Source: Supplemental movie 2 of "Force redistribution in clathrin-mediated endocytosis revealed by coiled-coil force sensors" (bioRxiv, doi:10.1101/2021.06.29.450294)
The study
The authors work in living fission yeast (S. pombe). They insert small coiled-coils, calibrated with optical tweezers and meant to unfold under pulling force, into End4p (homologue of HIP1R), a protein that links the plasma membrane to actin filaments at endocytic sites, and look at where the tagged protein is found in the cell.

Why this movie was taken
It shows over time cells in which the sensor cc-11pN was inserted just before End4p's actin-binding THATCH domain. End4p is tagged at its C-terminus with mEGFP. Movie 1 shows End4p-mEGFP without the sensor; movie 3 is another example with it. One panel, inverted contrast: darker means more End4p-mEGFP. Each frame is a maximum projection of confocal sections through the whole cell. The box marks a region the authors enlarge in a supplementary figure. Printed clock (min:s) runs from 00:00 to 05:00 over 31 frames, so about 10 s apart. Scale bar 5 µm.

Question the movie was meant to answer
How is the sensor-containing End4p distributed in the cell, and how, if at all, does its signal change over several minutes?

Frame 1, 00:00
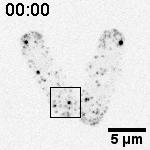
Two fission yeast cells are carrying End4p at many clathrin-mediated endocytic sites, mostly clustered at the growing tips. From other work, End4p's N-terminal ANTH domain binds membrane lipid together with epsin, while its C-terminal THATCH domain is thought to grip the actin network. THATCH cut off from the rest of End4p no longer reaches endocytic sites in fission yeast, so it seems to hold actin only as part of the whole protein (PMC8738963). Actin assembly can then pull the coated membrane inward against the high turgor pressure of a walled cell, and End4p normally stays at a patch for about 40 s (PMC6977972). The cc-11pN coiled-coil sits just before THATCH, in the path of that pull. mEGFP lies beyond it, so it reports where the actin-binding end is. An unfolded coil would remain part of the same chain, so brightness alone does not measure force.

At this moment End4p-mEGFP shows two levels of accumulation. Faint puncta crowd the cell ends and thin out along the sides, the usual polarity of endocytosis. A few foci hold far more protein: one on the flank of the right cell's upper tip, and others near a tip, along the side and in the boxed end of the left cell. These could be patches at peak assembly, several merged by projection, or abnormal End4p accumulations. Only their lifetimes can separate these: ordinary patches should disappear within a few frames.

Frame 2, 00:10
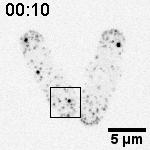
Ordinary endocytic sites are turning over End4p within this 10 s step, while the largest accumulations keep theirs. In the right cell, the strong doublet near the lower end has lost most of its End4p-mEGFP, and many faint puncta along the sides no longer match the earlier pattern, although both cells keep their tip-enriched polarity. This fits patches disassembling while new ones start elsewhere, so much of the sensor-containing End4p still seems to cycle.

Four foci remain intense: one at the right cell's upper tip and three in the left cell. The side focus is almost stationary, but the right cell's focus lies about 0.4 µm farther from the cell edge, and two others shifted about 0.25 µm. The largest may be moving inward, perhaps on actin, or sliding along the cortex; a projection cannot tell these apart. Ten seconds is still within a normal patch lifetime, so persistence does not yet make these foci abnormal.

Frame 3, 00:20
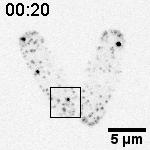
The four strongest End4p accumulations have now lasted 20 s with little obvious loss, while End4p at the faint sites around them has been redistributed again. Around the side focus and inside the box, most weak puncta no longer match those of 10 s ago, yet tip enrichment persists, so the cells are probably still starting and finishing patches as the large foci keep their protein.

The foci do not share an inward path. The left cell's tip focus shifted about 0.4 µm toward the cell edge and now looks elongated, perhaps sliding along the curved cortex or overlapping a neighbouring patch. The boxed focus drifted about 0.2 µm, while the side focus and the right cell's focus barely moved. This weakens my suggestion that the largest was steadily moving inward. Local wandering, with or without membrane attachment, fits better. Twenty seconds still overlaps a normal patch lifetime, and steady brightness could hide exchange of End4p molecules.

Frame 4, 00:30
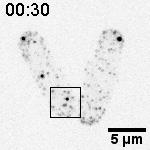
The sensor-containing End4p remains held in the same four large accumulations at 30 s, and at least two of them are mobile. The left cell's side focus, nearly still before, has moved about 0.8 µm, mostly along the cell's long axis toward the boxed end. The right cell's focus moved about 0.7 µm toward the tip and cell edge, reversing its earlier inward shift. Neither has obviously lost protein, so these are probably intact End4p assemblies that wander, carried by actin, drifting in the cytoplasm or sliding along the membrane. The other two moved only slightly. The left tip focus is compact again, so a short-lived neighbouring patch may have caused its elongation.

Meanwhile faint sites are again largely rearranged, including those along the right cell's middle, while tip enrichment holds. Ordinary turnover therefore continues alongside the large foci. Thirty seconds nears the length of a normal patch's stay, making peak-stage patches a less likely explanation, though not yet excluded.

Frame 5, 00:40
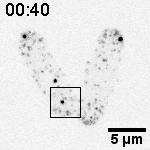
The left cell's side assembly has become strongly mobile while keeping its End4p. If this is the same focus, as its similar brightness and the unchanged count of four suggest, it moved about 1.8 µm in 10 s, diagonally across the projected cell. Ordinary coated pits usually stay near one cortical site until they internalize, so this step makes a detached cytoplasmic assembly more likely, drifting or probably carried by actin. Sliding along the near or far membrane remains possible in projection. The boxed focus also moved about 0.7 µm, whereas the left tip focus shifted only 0.3 µm and the right cell's barely moved, so some may be tethered.

None has visibly dispersed after 40 s, further weakening the normal peak-patch explanation. Meanwhile, the weak pair below the boxed focus has gone and a moderate punctum has appeared in the right cell's upper half, so ordinary End4p turnover continues around these persistent pools.

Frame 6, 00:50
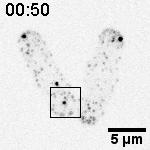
The large End4p assemblies have now outlasted the few tens of seconds of a typical endocytic patch. All four remain strong at 50 s, which favours stable accumulations over peak-stage sites. The side assembly slowed sharply, moving only about 0.4 µm further toward the boxed end after its 1.8 µm step. Such intermittent motion would fit brief actin-driven transport, or release and recapture by a tether, but random drift can also give uneven steps. The boxed assembly moved about 0.3 µm, while the two beside tip cortex hardly moved. Those two are probably held there by membrane or dense actin, although depth is hidden by the projection.

Ordinary sites keep exchanging End4p around them. At the right cell's lower tip, a broad weak patch has given way to several discrete puncta, and a small cluster has appeared beside its upper-tip assembly. The sensor-containing protein therefore still enters and leaves many sites, while a subset stays in long-lived pools.

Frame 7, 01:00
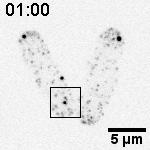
The left cell's side End4p assembly is moving again, but now its path has turned. Instead of continuing toward the boxed end, it moved about 1 µm, mostly sideways to the flank facing the other cell and slightly back toward its own upper tip. Such a turn argues against steady transport along one actin track; confined cytoplasmic drift or short actin-driven runs with changes of direction fit better, as does wandering along the membrane. The boxed and left-tip assemblies barely moved and the right cell's shifted only about 0.2 µm, consistent with local tethering.

All four have kept a strong signal for a minute, further supporting End4p pools that fail to disassemble on the normal schedule. Meanwhile, the small cluster beside the right cell's upper-tip assembly has faded and several mid-cell puncta have been replaced. A moderate punctum beside the boxed assembly remains, but 10 s is well within an ordinary patch's lifetime.

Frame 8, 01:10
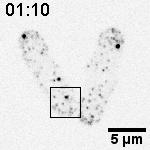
The right cell's End4p assembly has broken from its near-stationary position, moving about 1 µm along the flank away from the tip with no obvious loss of protein. Since 00:30 it had barely moved, so the local tethering I proposed for it can only be transient: perhaps a cortical or actin attachment let go, or the assembly slid along the membrane. Only the left tip assembly stayed put; the side assembly moved about 0.4 µm back from its flank.

Inside the box, the strong focus now lies about 0.8 µm closer to mid-cell, slightly elongated, almost where the moderate punctum sat. The assembly probably moved and now overlaps or has joined that punctum, but the old focus could instead have dispersed while the punctum gained End4p, so its continuity is less certain than the others'.

Ordinary sites keep cycling: the right cell's mid-region shows a largely new set of discrete puncta, including a moderate one in its upper half.

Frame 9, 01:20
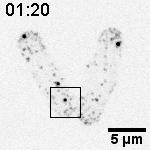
The boxed End4p assembly is again compact and intense, lying about 0.4 µm nearer the cell end, with no moderate punctum left beside it. This makes it more likely that one assembly persisted and briefly overlapped an ordinary patch, which has since lost its End4p or joined it, than that the old focus dispersed.

All four large pools have now lasted 80 s, well beyond a typical patch, and their movements remain uncoordinated. The side assembly moved about 0.6 µm toward the boxed end and now abuts a small punctum. A small punctum already stood close to this spot at 01:10, about 0.5 µm from the assembly, so the assembly probably drifted up to a neighbouring ordinary patch rather than carrying a bit of End4p with it. The right cell's moved about 0.3 µm back toward its tip, while the left tip's stayed still. Reversals like these fit local wandering or brief actin-driven pushes better than sustained transport.

Ordinary sites continue to turn over: the right cell's moderate upper-half punctum has faded, one nearby flank punctum persists, and new puncta have gained End4p in the left cell's upper half.

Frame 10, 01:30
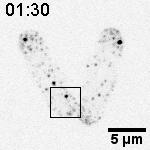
The left cell's tip assembly has now moved as well, shifting about 0.5 µm inward from the tip with its End4p intact after roughly 40 s near one spot. Every large pool has therefore shown mobility, so any hold by membrane or cortical actin is probably temporary, though a slide along the curved near or far membrane would look the same in projection.

The side assembly moved about 0.5 µm back from its flank to where its small companion had been, and no separate punctum remains. They may overlap or have joined, or the companion was an ordinary patch that lost its End4p. The boxed assembly reversed, moving about 0.5 µm toward mid-cell, while the right cell's edged tipward. Local wandering still fits best.

At 90 s none of the four has dispersed. Around them, the left cell's upper-end puncta are largely replaced, and one of the right cell's flank puncta has strengthened beside a persistent neighbour, consistent with continuing recruitment and loss of End4p at ordinary sites.

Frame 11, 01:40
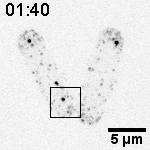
The left cell's tip assembly is carrying its End4p deeper into the projected cell, moving another 0.6 µm or so. Its two latest steps, about 1 µm together, run roughly away from the tip edge. That could be a short actin-driven run or release into the cytoplasm, though sliding along the near or far membrane would look alike and two steps can agree by chance. The right cell's assembly also moved about 0.4 µm in from its flank, while the boxed one moved about 0.6 µm across the cell and the side one about 0.4 µm toward its flank.

The side and right-cell assemblies now look elongated, the latter with a short tail. Either may overlap an ordinary patch, contain several clumps, or have moved while the sections were collected.

All four pools remain at 100 s. Meanwhile, moderate puncta around the left side assembly have disappeared, and two in the right cell's lower half have faded or gone, so ordinary sites still release End4p.

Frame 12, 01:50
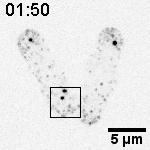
The left cell's side End4p assembly has made another fast move, into the boxed end, and now sits only about 1 µm from the assembly already there. The simplest pairing has it travelling about 1.4 µm while its neighbour shifted about 0.2 µm. The two could have exchanged places, but that would need both to move farther. A long step after several small ones resembles the one at 00:40, so brief actin-driven runs or release from a temporary tether remain plausible, with random drift or membrane sliding not excluded. The two assemblies remain distinct, and their separation in depth is unknown.

The left tip assembly's inward movement has stopped: it shifted only about 0.2 µm, sideways across the cell, which weakens the idea of a directed run. The right cell's is compact again without its tail, so the tail was probably a transient neighbouring patch or motion during acquisition.

All four pools persist at 110 s. In the right cell's middle, a flank pair has given way to one weaker punctum while another nearby site keeps its End4p, so ordinary turnover continues.

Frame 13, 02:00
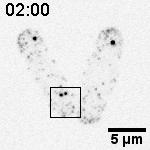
The two large End4p assemblies in the left cell's boxed end have drawn closer, from about 1 µm to 0.6 µm apart, and now lie side by side across the cell. They remain separate, so this is not yet fusion. Which is which is uncertain: the shortest paths require only about 0.4 µm each, but the larger assembly was nearer mid-cell before, and matching by size would have them pass each other, each moving about 0.7 µm. Chance encounter, a shared actin network or self-association of End4p could all bring them together; a projection may also hide a gap in depth.

The left tip assembly moved about 0.6 µm toward the flank facing the other cell, and the right cell's about 0.3 µm, so local wandering continues. All four pools persist at two minutes. Meanwhile, puncta in the right cell's lower half have disappeared and weak ones have appeared in the left cell's middle, consistent with continuing turnover at ordinary sites.

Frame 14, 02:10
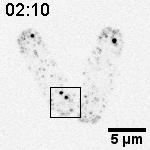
The two large End4p assemblies in the boxed end met without joining. Their spacing has widened from about 0.6 to 0.9 µm, one now lying nearer mid-cell and the other nearer the cell end, and both keep a strong signal. The approach was therefore more likely a brief encounter, or a near miss at different depths, than the start of fusion. Any shared actin or End4p self-association was too weak, or too flexible, to hold them close. The shortest paths are about 0.3 and 0.5 µm, but the two now look similar in size, so the size-based matching I considered at 02:00 is unreliable.

The left tip assembly moved about 0.5 µm back toward its tip, and the right cell's moved about 0.3 µm tipward, again fitting local wandering. All four pools persist at 130 s. Meanwhile, several lower-half puncta in the right cell have gone as another appeared near its flank, and a new group has gained End4p in the left cell's middle, so ordinary sites still cycle.

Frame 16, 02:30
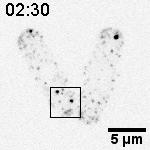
The two large End4p assemblies in the boxed end have now clearly parted, their spacing growing from about 0.9 to 2.2 µm. Most of that came in the first 10 s, when the one nearer the cell end moved about 1 µm away while its partner barely shifted; later steps were 0.4 µm or less. Both keep a strong signal, so their encounter left no lasting link. Because their distance in depth is hidden, they may never have touched, and the parting says little about whether their surfaces can stick. One assembly moving alone suggests independent drift or a brief actin push rather than shared flow.

The left tip assembly moved about 0.6 µm outward in two steps, returning to the tip edge, and the right cell's moved about 0.5 µm tipward. Re-attachment to the cortex is possible, but chance wandering would look the same. All four pools persist at 150 s.

Ordinary sites continue to cycle: a moderate punctum in the left cell's upper half came and went within the interval, and the right cell's upper-flank pair was lost as new puncta gained End4p elsewhere.

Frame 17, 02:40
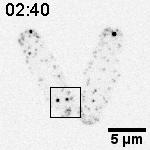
The two large End4p assemblies in the boxed end are approaching again, their spacing falling from about 2.2 to 1.2 µm. By the shortest pairing, the one nearer mid-cell moved about 1.1 µm toward the cell end while its partner moved about 0.6 µm across the cell toward it; an exchange of places would need 1.6 to 1.8 µm from each. Separation followed by return does not require attraction, because two mobile bodies confined in a narrow cell end will meet repeatedly by chance. A loose shared actin tether could also do this, so their parting does not rule out a flexible link.

The left tip assembly stayed at the tip edge, weakly supporting renewed cortical attachment, while the right cell's moved another 0.5 µm or so toward its tip. All four pools persist at 160 s. Meanwhile, a moderate punctum has gained End4p in the left cell's upper half, and the right cell has lost two upper-half puncta as others formed along its inner flank, so ordinary sites still cycle.

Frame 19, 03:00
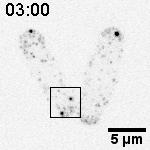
The two large End4p assemblies in the boxed end have parted again, and mostly one of them moved. By the shortest pairing, which their relative sizes also support, the larger one moved about 1.3 µm and then 0.7 µm, ending at the cell-end edge, while its neighbour drifted only 0.2-0.3 µm per step. Spacing barely changed at first (1.2 to 1.4 µm), then reached 2.2 µm. Such unequal motion argues against bulk flow carrying both, or a short, stiff link; a brief actin push, free drift or sliding along cortex remain possible.

The left tip assembly has now stayed put for about 30 s, strengthening the case for temporary cortical attachment. The right cell's shifted about 0.3 µm toward its outer flank, then stopped.

All four pools persist at three minutes, but the left tip assembly has slowly shrunk: its signal is roughly a quarter below its 01:10 level, while the other three show no clear loss. It may be giving up some End4p. Weak sites throughout both cells have paled too, probably by bleaching, and display saturation would hide modest fading in the most intense pools. Meanwhile, two moderate puncta in the right cell's lower half lost their End4p within 10 s, so ordinary patches still cycle beside these long-lived pools.

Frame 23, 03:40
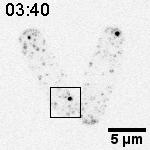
The two large End4p assemblies in the boxed end have come together and now look like one nearly round body, larger than either was before. Their spacing fell from about 2.2 to 1.7, 1.4 and 0.4 µm before they became indistinguishable. The larger one made most of the journey, with steps of about 1.1 and 1.4 µm, while its partner moved 0.3 µm or so per step. The joint body keeps about the same total signal as the touching pair 10 s earlier, so neither dispersed. A maximum projection does not add signals stacked in depth, so a larger, round body favours joining over one passing above the other, though staying together would be the stronger test. Two protein-rich droplets coalescing would look like this, as would soft clumps sticking; in other work the budding yeast homologue Sla2 forms liquid droplets in vitro (PMC13615978). A brief actin push or chance drift could have brought them together.

The left tip assembly moved about 0.9 µm inward in small steps, so the cortical attachment I favoured at 03:00 was brief at most. The right cell's stayed almost still, its End4p intact. Ordinary sites keep cycling: a moderate punctum in the right cell's lower half strengthened, then faded.

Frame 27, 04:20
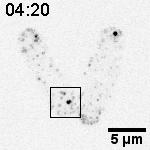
The merged End4p body in the boxed end has held together, now a single focus for at least 40 s with steps of 0.4 µm or less. The earlier encounters parted within 10 to 20 s, so this one probably left the two assemblies adhering or coalesced. Its outline has varied: round at 03:50 and 04:10, elongated at 04:00 and two-lobed now. A soft or liquid-like body, two stuck bodies turning, or an abutting ordinary patch could each do this, so the lobes alone do not show that the two stayed unblended. Its total signal has stayed near that of the pair before contact.

The left tip assembly has dimmed abruptly. It was still strong at 04:00, lost about 40% of its signal by 04:10 and has only partly recovered, if the focus about 0.9 µm away on the inner flank is the same one. These are also some of its longest steps, about 0.5 and 0.9 µm, so movement while the sections were collected may have weakened it. Shedding End4p or breaking up is the alternative, with small puncta beside it. The right cell's pool drifted only 0.3 µm without obvious loss.

Most weak puncta turned over, but one on each cell's flank stayed near one spot throughout, either slow patches or repeated recruitment there.

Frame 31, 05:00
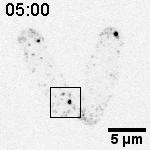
The left tip assembly again shows an intense End4p signal, back near its level just before the dip. It moved about 0.6 µm, turned, moved another 0.6 µm, then slowed near the inner flank, compact and intense from 04:40. The recovery as it slowed makes motion or passage between optical sections the likelier reason for the dip, though loss and re-recruitment of End4p would look similar. It is still roughly 40% weaker than in the first minute, about as much as the cells as a whole have paled, so bleaching may explain much of that.

The body in the boxed end has stayed single for about 80 s despite moving up to 0.6 µm in a step, and its two lobes have mostly disappeared. That strengthens lasting adhesion or coalescence over overlap in depth. The right cell's assembly has kept within about 0.3 µm for two minutes, its signal intact, so this pool is probably tethered or caged now.

Both long-lasting flank puncta lost their End4p, so they behaved as slow or repeatedly refilled patches. Over five minutes, then, much sensor-containing End4p kept cycling while a subset stayed in mobile, long-lived assemblies. They could be patches that failed to disassemble or End4p condensates held by self-association; two joining into one rounded body favours condensates. Lifetime alone does not show the coil's folding state.

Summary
End4p links endocytic membrane to actin, letting actin assembly pull the coat inward against turgor. Here the cc-11pN coil sits in that link, and C-terminal mEGFP reports where the actin-binding end is. From 00:00 End4p formed two populations. Faint puncta, densest at the cell tips, were largely rearranged between 10 s frames, consistent with patches assembling, moving and disassembling. Two flank puncta lasted longer but were gone by 05:00. Four intense assemblies, three in the left cell and one in the right, outlasted the roughly 40 s that End4p normally stays at a patch (PMC6977972). They wandered independently, pausing and sometimes moving 1-2 µm in one step (00:40, 01:50). Two in the boxed end met and parted repeatedly (02:00-03:00), then became one rounded body at about 03:40 that stayed single to 05:00 and kept about the pair's combined signal. The left tip assembly faded slowly, dimmed briefly at 04:10-04:30 while moving fast, and was intense again by 04:40. The right cell's assembly hardly moved after 03:00. Release into the cytoplasm, actin pushes or membrane sliding could explain the motion; the projection cannot separate them.

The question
Sensor-containing End4p is distributed between many short-lived, tip-enriched puncta and a few intense, mobile, long-lived assemblies. The puncta turn over from the first step (00:00-00:10), as they do in the sensor-free cells of movie 1. The assemblies persist throughout (00:00, 00:50, 01:40, 02:30, 05:00), falling from four foci to three by joining. Movie 1 shows no comparable foci in five minutes, while movie 3, with the sensor, shows about a dozen, so the assemblies go with the inserted coil. The cells' total signal falls about 40% by 05:00, and that of movie 1 about 60%, probably by bleaching. The darkest foci are display-saturated, which hides gradual change or molecular exchange. The movie answers clearly for distribution and persistence in these two cells, but only partly for protein amount. It does not show whether the coil is unfolded, or whether force or merely the insertion causes the assemblies; that needs coils of other stabilities or positions.

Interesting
1. Two assemblies became one larger, rounded body after about 03:40 despite earlier partings, without losing total signal. Joining is likely; whether they mixed like liquid droplets or stuck as soft clumps is open. In other work the budding yeast homologue Sla2 forms liquid droplets in vitro (PMC13615978), and the inserted coils might also bind one another. Fast volumetric imaging with differently coloured End4p would distinguish adhesion from mixing.

2. Pauses alternated with long steps (00:40, 01:50), suggesting temporary tethering and brief actin-driven pushes, although confined drift remains possible. The uneven motion is clear; its cause is a guess. Faster 3D tracking with actin and membrane markers, then acute Arp2/3 inhibition or Latrunculin A, would test it.

3. No new assembly of comparable, lasting intensity was evident in five minutes, and the cells carried different numbers. Formation may be rare, with existing pools collecting End4p or passing to daughters. Absence here is fairly clear, but two cells make the interpretation weak. Hour-long imaging through division would reveal origin and inheritance; photobleaching recovery would test exchange, and coat and actin markers would test whether they are failed endocytic sites or separate condensates.

